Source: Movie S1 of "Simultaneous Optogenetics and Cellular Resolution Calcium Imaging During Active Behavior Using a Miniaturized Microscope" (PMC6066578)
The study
The authors build a head-mounted microscope with one blue LED for calcium imaging and one orange LED for optogenetics, and test it in freely moving mice.

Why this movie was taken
It is an example of imaging, light stimulation and behaviour recorded together. Axon terminals from the basolateral amygdala (BLA) carry ChrimsonR, a red-shifted excitatory opsin; neurons in the nucleus accumbens (NAc) express GCaMP6s and are imaged through a GRIN lens at 15 frames per second. Left: DF/F (black to green to yellow, 0 to about 0.18) with a clock in seconds and cell outlines; red and pale outlines are two classes, probably from the authors' analysis of each cell's trace against light onsets (colour key not in caption). Right: mouse in a 30 x 30 cm box. In this test, minutes 0-5 are baseline; in minutes 5-25, being on one side triggers 1-2 s trains of orange light (20 Hz) every 3-4 s. The paired side is not stated. No scale bar.

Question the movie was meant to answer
How does the activity of individual NAc neurons relate to BLA terminal stimulation and to the mouse's position?

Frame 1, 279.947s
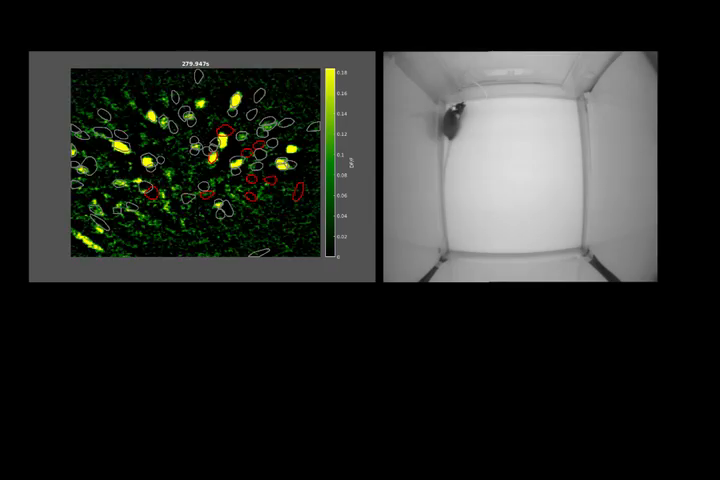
The nucleus accumbens (NAc) is made up mostly of GABAergic medium spiny neurons, which rest at hyperpolarised potentials and fire when enough excitatory input converges on them. One source is the basolateral amygdala (BLA), whose glutamatergic axons carry information about emotionally significant cues and synapse directly on both main classes of medium spiny neuron [PMC10645419]. In other work, mice work to stimulate these terminals [PMC10645419], although the place preference it produces can be modest [PMC9886947]. Here orange light will open ChrimsonR in the terminals, depolarising them to release glutamate onto NAc cells. Some cells should be excited directly, while others may be suppressed through local inhibition. GCaMP6s reports the calcium that enters with spiking and decays slowly, so a bright cell has probably fired within the last second or two.

At 280 s the session is still in baseline, about 20 s before light can be triggered, so this activity is not due to orange stimulation. A sparse set of roughly a dozen cells is active, scattered among many quiet neighbours, as expected of spontaneous accumbens firing. Most red-outlined cells are silent, though one near the centre overlaps a strong signal. Weak opening of ChrimsonR by the blue imaging light could add some drive, which one frame cannot exclude. The mouse is close against a wall with its head in a corner, a common position for mice in an open box.

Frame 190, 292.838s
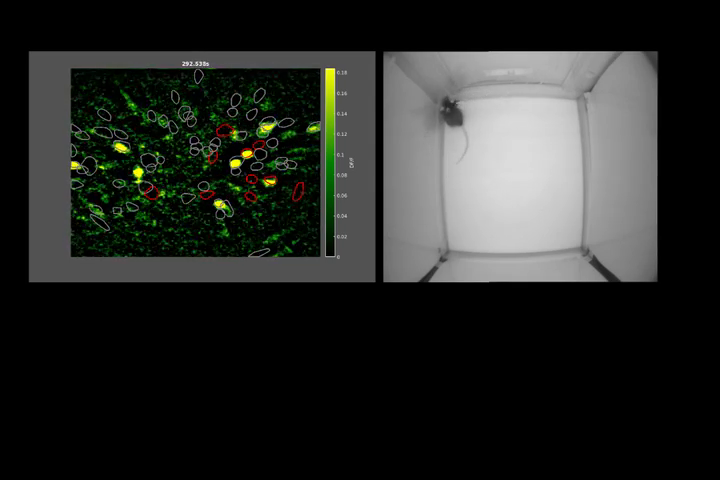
The NAc is still in baseline at 292.5 s, and its active ensemble has turned over while the mouse stays in the same corner. Several cells toward the upper edge of the field, bright at 280-282 s, fall quiet over the next few seconds, as does the central red-outlined cell. From about 284 s, two other red-outlined cells on the right show signal, one fluctuating and the other weaker. Whatever the red class means, its members can therefore be active without orange light.

A curved process below a pale-outlined cell right of centre lights up from 280.5 to 283.5 s, just after that cell brightens and while the mouse is motionless. This is probably calcium in a long dendrite of the cell, since no movement is there to shift the tissue.

A few cells stay bright throughout, and an unoutlined one on the left remains bright from 284 s. GCaMP6s decay alone should not last that long, so these cells are probably firing repeatedly, driven by sustained cortical, hippocampal or amygdala input. The mouse starts shifting its head and body only after about 283 s, so changing posture or sensory input may contribute to the later turnover more than location.

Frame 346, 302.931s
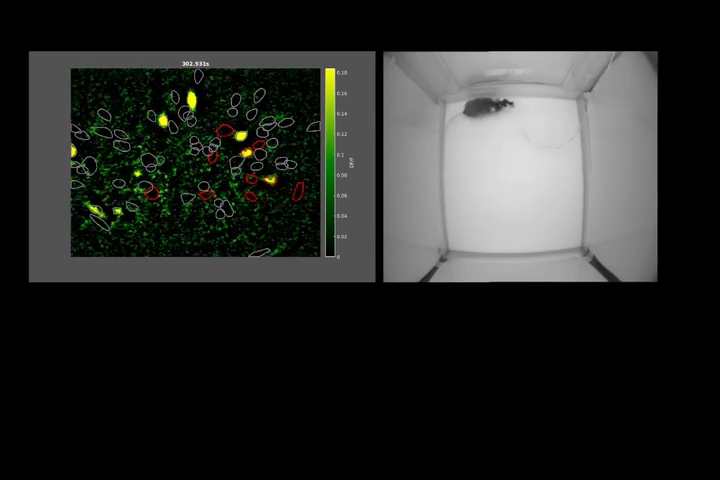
The NAc replaces one active ensemble with another, and the switch straddles the 300 s mark when light becomes available. The earlier group fades gradually from about 294 to 299.5 s, as the mouse turns out of the corner, doubles back and settles along the adjacent wall. That decline precedes any permitted stimulation, so it probably reflects falling excitatory input or local inhibition as behaviour changes, followed by slow GCaMP6s decay.

Between 299.7 and 300.9 s three previously quiet cells become strongly active although the mouse has stopped moving. Two of them, one unoutlined near the upper edge and one pale-outlined on the upper right with a short process, stay so at 302.9 s. The third, a pale cell on the upper left, fades by 302 s as its neighbour takes over. No light marker appears at any of these times, and spontaneous turnover looked similar earlier, so spontaneous input is likelier than release from ChrimsonR terminals. None of the three is red-outlined. One central-right red cell, weak at 301.1 s, becomes strongly active again at about 302.1 s, also without light, while another was already active before 300 s. Responses repeating every 3-4 s would support a light-driven origin.

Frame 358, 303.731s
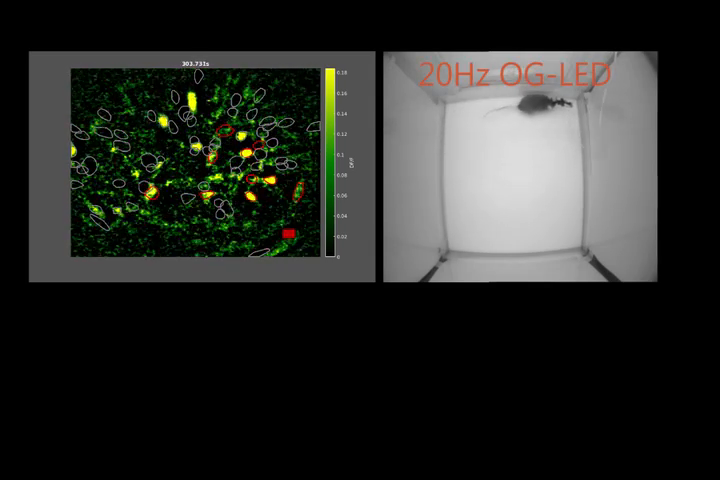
BLA terminals are now being driven by light, and a distinct subset of NAc neurons responds. The stimulation label appears by 303.3 s, as the walking mouse crosses the middle of the box along the wall, so the half it is entering is probably the paired one. Walking began before the light, so the light did not start it.

Several quiet red-outlined cells begin to brighten by 303.5 s, and at least three are strongly active at 303.7 s; two already active red cells also intensify. This build-up over a few hundred milliseconds fits repeated glutamate release summing into spikes, followed by GCaMP6s rise, and supports red as the light-excited class. Fainter, streaky signal between cells may be dendritic calcium, out-of-focus cells or tissue motion as the mouse walks.

The three cells that switched on around 300 s preceded this first marked train, so their activity was probably spontaneous. One pale-outlined central cell also started just before the label.

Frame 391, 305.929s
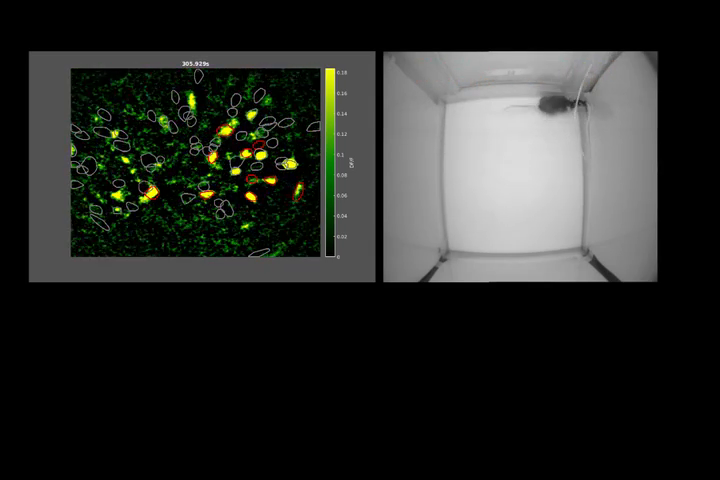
BLA terminals stop being driven between 304.3 and 304.5 s, after about a second of light, but the NAc response outlasts the train. During it, the remaining dim red-outlined cells join in, except one on the upper right that stays silent. Most remain bright at 305.9 s. This persistence rules out orange light leaking into the image as the cause, and probably combines slow GCaMP6s decay with some continued firing. One small red cell rises briefly and is nearly gone by 305.9 s, fitting decay after a short burst.

Three pale-outlined cells on the centre-right switch on only after light-off, one from 304.9 s and two later. They could reflect release from local inhibition, or spontaneous turnover. Two pale cells active earlier dim, perhaps through inhibition. The streaky signal peaks with the train while the mouse has paused, making calcium in dendrites likelier than walking motion. The mouse then advances into the corner; one train cannot link light to that choice.

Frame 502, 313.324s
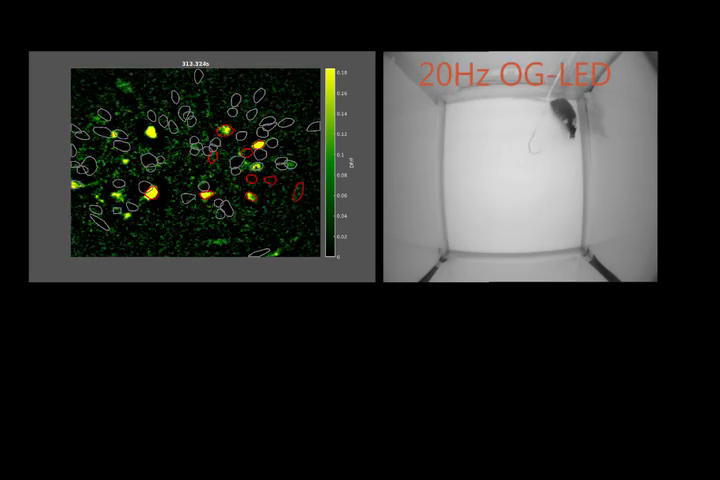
The light-excited NAc ensemble runs through a second cycle, so its response repeats. Light drives the terminals again from 308.5 to 309.3 s, 5 s after the first train began. Most red-outlined cells have decayed by 308.3 s, brighten together by 309.1 s and fade again by 312-313 s. The label at 313.3 s marks a third train, just beginning because the red cells have not yet risen. Decay is cell-specific: the small red cell brightens and is gone by about 311 s, while the left one, silent until the first train, barely fades at all, suggesting briefer versus sustained firing. The display ceiling may hide changes in that cell.

The mouse has turned along the side wall and barely moves from 308.5 s, so locomotion cannot explain the second response or its streaky signal, which again rises with the light. The upper-right red cell switches on abruptly at 309.9 s, about half a second after light-off, and stays bright, so it may not be directly driven. Two of the pale cells that followed the first train stay bright through the second, so this drive does not silence them. None of the three switches on again after it, favouring spontaneous turnover over release from inhibition.

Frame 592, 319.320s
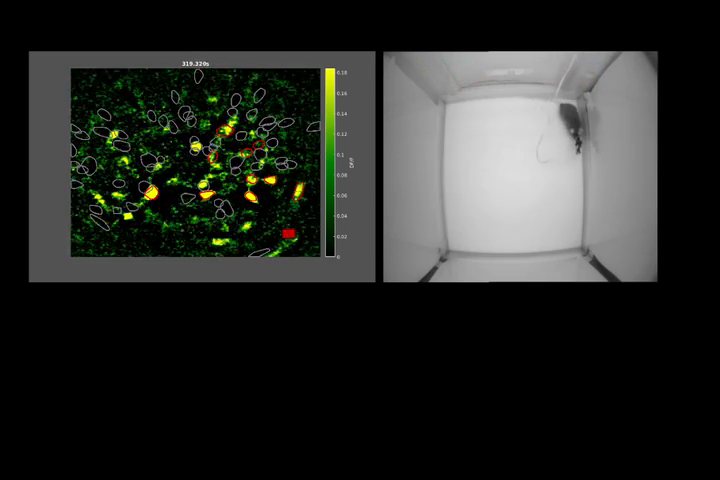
BLA terminals complete one train and are driven through another, and the NAc answers with a similar ensemble both times. The light-on marker in the calcium image shows trains at 313.5-314.3 s and 318.5-319.3 s; the video label is missing for the second. Most red-outlined cells are strongly active at 314.3 s, decay to near baseline by 318.3 s in the briefer responders, and are bright again at 319.3 s. The central red cell reaches only about half its previous peak on the second train, so recruitment is already becoming uneven.

Decay again differs between cells: a small right-hand red cell is dim by 315.3 s, while the left one stays bright throughout. The upper-right red cell fades and does not clearly recover at 319.3 s, further weakening its link to light. Conversely, a small pale cell just above a lower-centre red one and unoutlined signals at the lower edge follow both trains, suggesting wider recruitment or shared dendritic signal. A pale central cell starts by 317.1 s, between responses, and is probably spontaneous. The mouse stays near the same corner, making small turns, so locomotion cannot explain the repeats.

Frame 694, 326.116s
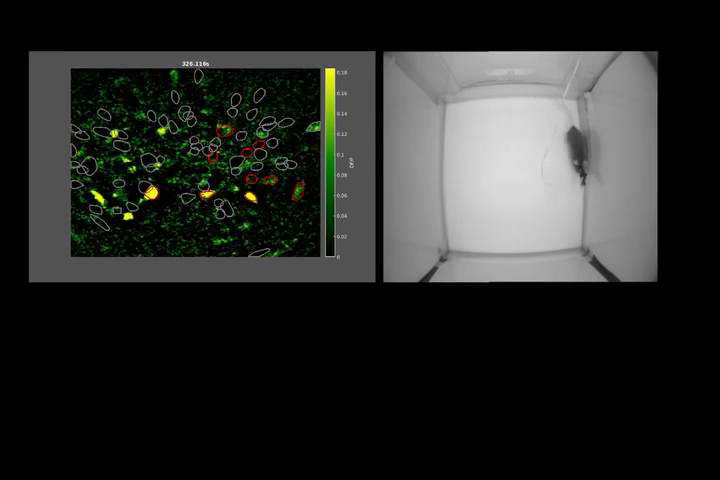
BLA terminals are driven again from 323.5 to 324.3 s, and the light-excited NAc ensemble completes another cycle. Most brief red-outlined responders fall near baseline by 322.7 s, rise during the light and fade again by 326.1 s. The mouse holds nearly the same posture in the corner from 320.5 to 324.5 s, so movement cannot explain the renewed response. It begins walking along the side wall only as that response declines.

Not every cell resets. The left and two lower-centre red cells stay bright between trains, suggesting continued firing on top of GCaMP6s decay. Recruitment narrows this time: the central red cell and its upper-right neighbour hardly respond, and several others take 0.4-0.6 s to rise instead of 0.2-0.4 s, perhaps because release or excitability is falling with repeated trains. The lower-edge signals return about as strongly as before.

A pale upper-right cell is active from 319.9 s, followed by two neighbours from about 322.3 s. The first does not return after the next train, favouring spontaneous input over rebound from inhibition. The pale central cell has faded by 323.9 s despite the light, so it is not reliably driven.

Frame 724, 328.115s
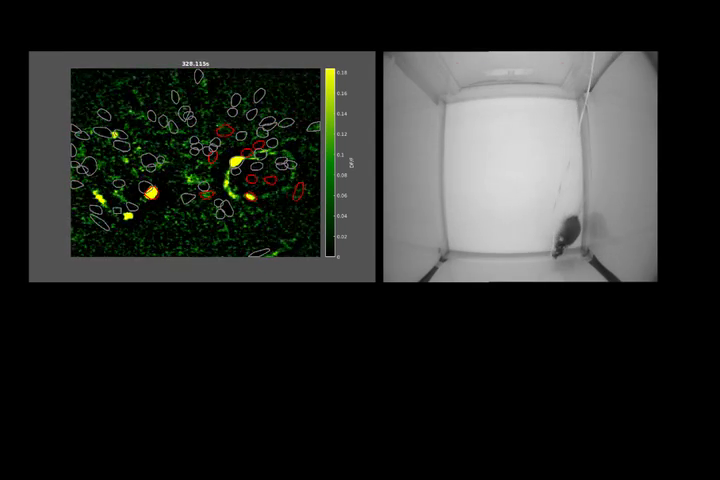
The light-excited NAc ensemble finishes resetting, while one pale-outlined cell on the centre-right becomes strongly active on its own. Its cell body is bright by 327.7 s, and over the next 0.4 s a curved signal builds from it past neighbouring cells, with a fainter branch the other way. This is probably calcium spreading through long dendrites, from back-propagating spikes or a dendritic plateau; spiny neurons elsewhere in the striatum generate such plateaus [PMC4166350]. Soma and process both begin to rise at 327.5 s, so which leads cannot be resolved. The same curve lit up with the same cell at 280.5-283.5 s while the mouse was motionless, and nearby bright cells do not streak now, so tissue motion is unlikely.

Nearly all red-outlined cells are now quiet. The left and one lower-centre cell stay bright, while the other lower-centre cell fades. The pale cell is therefore probably responding to other input rather than a train. Responses have recurred about every 5 s, so the next is not yet overdue. The mouse walks down the side wall and is turning in the corner when the cell switches on; one event cannot link them.

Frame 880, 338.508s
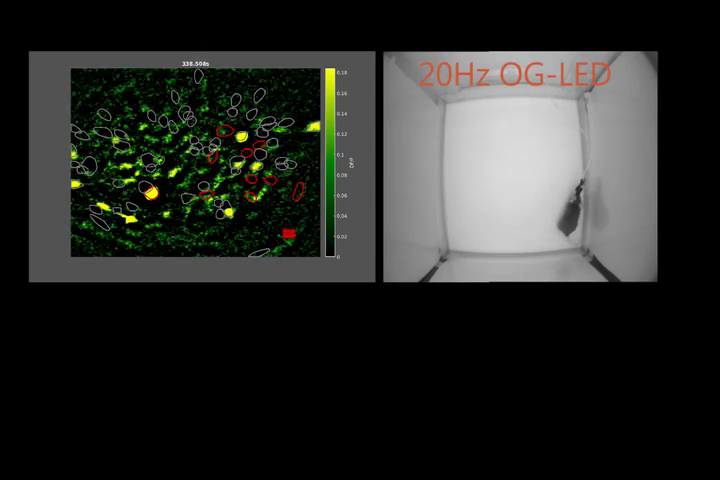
BLA terminals drive two more NAc responses 5 s apart (light at 328.5-329.3 and 333.5-334.3 s), and a third train is starting. That spacing fits 1-2 s trains separated by 3-4 s gaps. About six red-outlined cells are active at 329.9 s, most are quiet again at 333.3 s, and about six are active at 335.1 s. The central and upper-right ones hardly take part. The mouse faces the side wall during the first response and away from it along the lower wall during the second, so the ensemble follows the light rather than head direction. The left red cell again never resets.

At 338.5 s light is on, but most other red cells are dim, so synaptic drive has probably not yet built up. The abundant streaks began about a second before the light, as the mouse turned and set off up the side wall. Tissue motion may contribute, but the faster walk at 326-327 s produced few streaks, so activity linked to this behaviour is at least as likely.

Pale cells keep their own timing. One in the lower centre starts at about 330.4 s and persists through the next train. Another on the upper right switches on at 336.5 s, while the mouse is still, with a short process, probably a dendrite, suggesting other inputs.

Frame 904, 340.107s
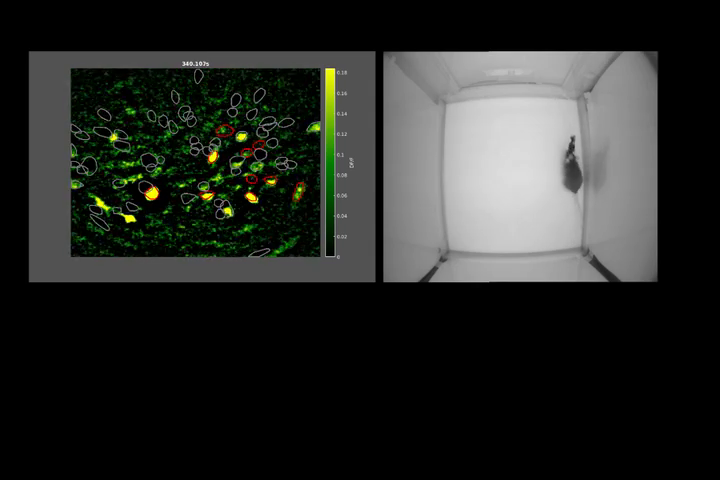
BLA terminals complete this train, and the NAc light-excited ensemble responds again after the delay expected from building synaptic drive. Most red-outlined cells are still dim at 338.7 s. Two on the right and one in the lower centre are active by 339.1 s, and the central one becomes strong from 339.3 s, its largest response since 314 s. This stagger probably reflects differences in synaptic input or excitability. The light marker disappears between 339.3 and 339.5 s, yet most responders stay bright at 340.1 s, while the far-right one begins to dim. Of the upper-right red cells, one responds for less than a second and another not at all, so recruitment is again partial, but not simply shrinking with each train.

The mouse walks until 339.1 s, pauses until about 339.7 s, then moves its head from the wall. The streaks peak at 339.3 s and stay high through the pause, then subside only after light-off. Much of the streaking is therefore probably calcium in dendrites or neuropil rather than tissue motion.

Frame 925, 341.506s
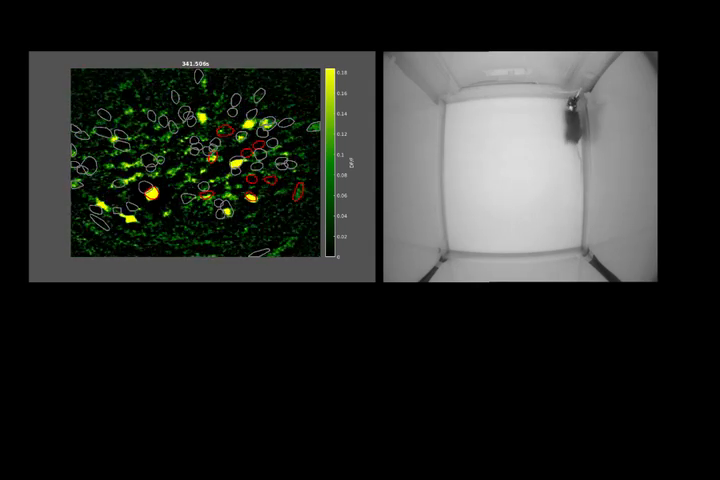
The NAc hands over from its light-excited ensemble to a different set of cells. No light marker is visible; the small right-hand red cell fades into the background by 341.1 s and the far-right one is below half its peak. The central red cell declines only slowly, still at about two-thirds of its peak at 341.5 s, and the left and lower-centre red cells persist, through slow GCaMP6s decay and probably some continued firing.

A cell within the centre-right pale group, the one with the curved process, becomes active at 341.3 s. Upper-right cells join at the same time, and an upper-centre one switches on by 341.5 s. They start about 2 s after light-off, too late for direct BLA excitation. Rebound from inhibition is possible, but behaviour-related input is as plausible: the mouse walks into the corner until about 341.1 s, then nearly stops as they build up.

Streaks stay modest during the walk, ease, and return at 341.5 s with little body movement. They can therefore appear without either light or walking, alongside this new group of active cells.

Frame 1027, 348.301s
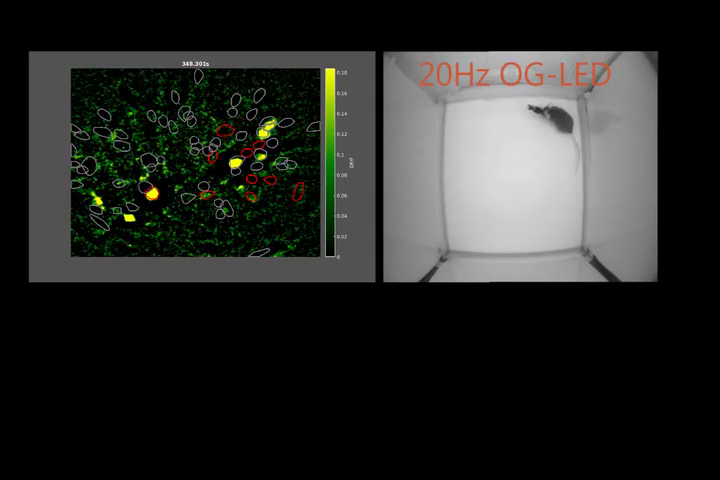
BLA terminals drive another partial NAc response, while a separate ensemble keeps firing through it. Light is on from 343.5 to 344.3 s; by 344.9 s four brief red-outlined responders are bright, with the mouse still in the corner. The far-right and small right cells dim by 346.1 s, and the two lower-centre ones decay more slowly, falling below half their peak by 348.3 s. The central red cell, strong after the previous train, responds only weakly, so a cell's recruitment varies between trains. Light is on again at 348.3 s, but the brief responders remain dim, as expected if this train has only just begun; the mouse has already turned out of the corner to face along the wall.

The upper-right pale pair and the central pale cell stay bright throughout, so continued firing from other inputs is likelier than rebound from inhibition. A neighbouring pale cell joins by 345.3 s, after the light.

The curved process below the central pale cell lights up again from 341.9 s, just after that cell and well before the light, and fades by 345.5 s while the cell body stays bright. It has now appeared with this cell three times, so it is probably its dendrite, and its calcium can fall while the soma keeps firing.

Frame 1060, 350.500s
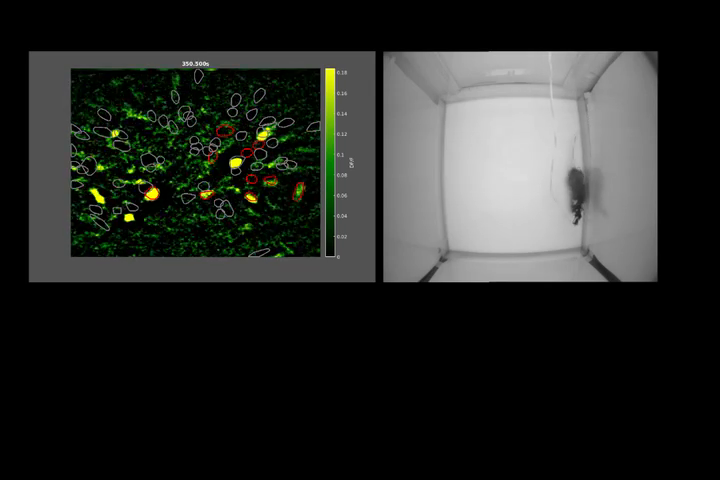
BLA terminals drive the same partial NAc ensemble again, and this response clearly precedes the run that follows. Four brief red-outlined responders are dim or only partly active at 348.7 s, brighter by 349.1 s and strong at 349.3 s, while the mouse, facing along the wall, holds its posture. Only after this does it turn back and run down the side wall, with light off by 349.5 s. The run could be a response to the train, but most trains have had no such sequel.

Decay again differs: the small right-hand cell and then the far-right one weaken by 350.5 s, while the two lower-centre cells persist. The central and upper-right red cells again barely respond, suggesting that recruitment has narrowed toward a reliable core.

The pale upper-left signal strengthens too, but its rise starts by 348.1 s, before the light, so the train did not start it. Streaks rise with the light before the run and peak at 349.5 s, as calcium would, and reappear more weakly as the mouse runs, when tissue motion may contribute.

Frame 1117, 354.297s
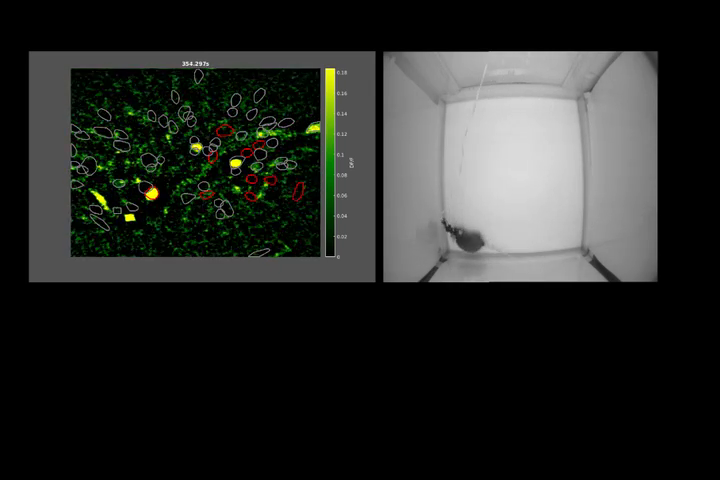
BLA drive lapses as the mouse leaves the half-box where every train so far has occurred, and the NAc light-excited ensemble falls silent. The far-right red-outlined cell is already dimming; the two lower-centre responders fade from 351.1 s, one reaching baseline by 353.1 s and the other soon after. The mouse reaches the midline along the lower wall at about 353.1 s and is in the opposite corner by 354.3 s. With trains 5 s apart, the next was due at 353.5 s, when the mouse had just crossed, yet no light label or red response appears by 354.3 s, so position probably gated the stimulation. A longer absence would confirm this.

The left red cell stays bright even so. It was silent until the first train and has been at the display ceiling almost ever since, so light may have switched it into lasting firing or raised calcium that never cleared; other sustained input is also possible.

Pale cells keep their own timing: a central one is active from 351.1 s onward, the upper-left one weakens, and one at the right edge switches on by 354.3 s. Streaks subside after 350.5 s despite brisk walking, so locomotion alone does not explain them.

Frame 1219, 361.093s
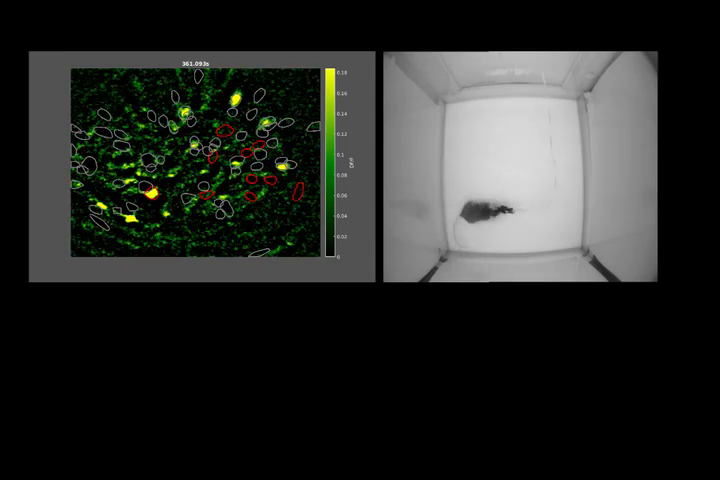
With BLA drive absent, the NAc light-excited ensemble stays silent while other neurons keep firing. No light label appears, and every red-outlined cell except the left one stays near baseline. By 361.1 s more than 11 s have passed since the last light, so two trains have been missed, strengthening the case that position gates stimulation. The left red cell stays bright throughout, so whatever started it, its signal does not need recent trains.

The pale cells turn over as the mouse pauses in the corner. By 356.5 s one on the upper right and one on the right are active and persist, and the central one strengthens. An upper cell joins at 358.1 s, before the mouse starts to leave the corner, and two central cells fade by 361.1 s. Cortical, hippocampal or natural amygdala input probably selects these cells, but one visit cannot link them to place.

Curved streaks appear by 359.5 s and spread by 361.1 s as the mouse walks and turns away from the wall. Their concentric pattern does not settle their origin, because it also appeared during trains while the mouse was still; movement-linked activity and tissue motion both remain possible. The mouse now faces the probable paired half.

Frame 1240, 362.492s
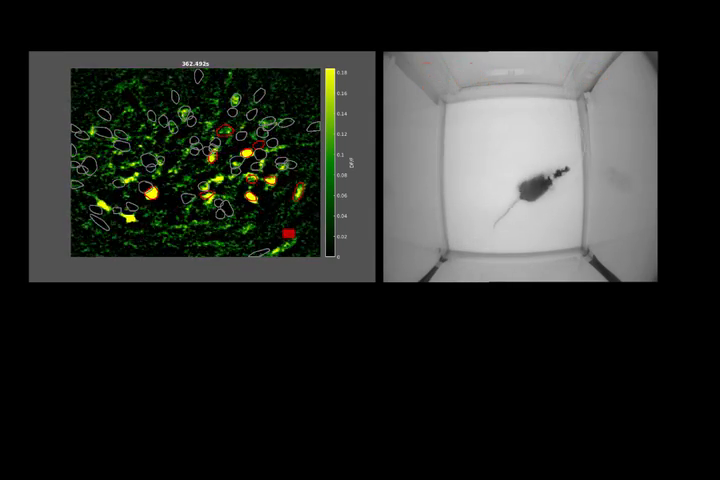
Re-entering the paired half restores BLA drive, and the NAc light-excited ensemble returns with broader recruitment. The light label appears at 361.5 s as the mouse's body crosses the midline, after about 12 s without light while it was away. The earlier 5 s rhythm would have put the next train at 363.5 s, so this one was started by entry, and position gating is now well supported. Red-outlined cells other than the left one are still dim at 361.7 s. One in the upper-right group leads from 361.9 s, several right and lower cells build by 362.3 s, and the central one follows by 362.5 s. The mouse walks fast until 361.9 s, then stops as the responses build.

The central cell and the upper-right leader barely answered the last train, so the narrowing was reversible. The pause may have let depressed synapses or excitability recover.

The pale cells on the upper and right sides, steady until 361.5 s, fade as the red cells rise. Local inhibition is plausible, but loss of behaviour-related input as the mouse moves would look the same, and pale cells have persisted through other trains.

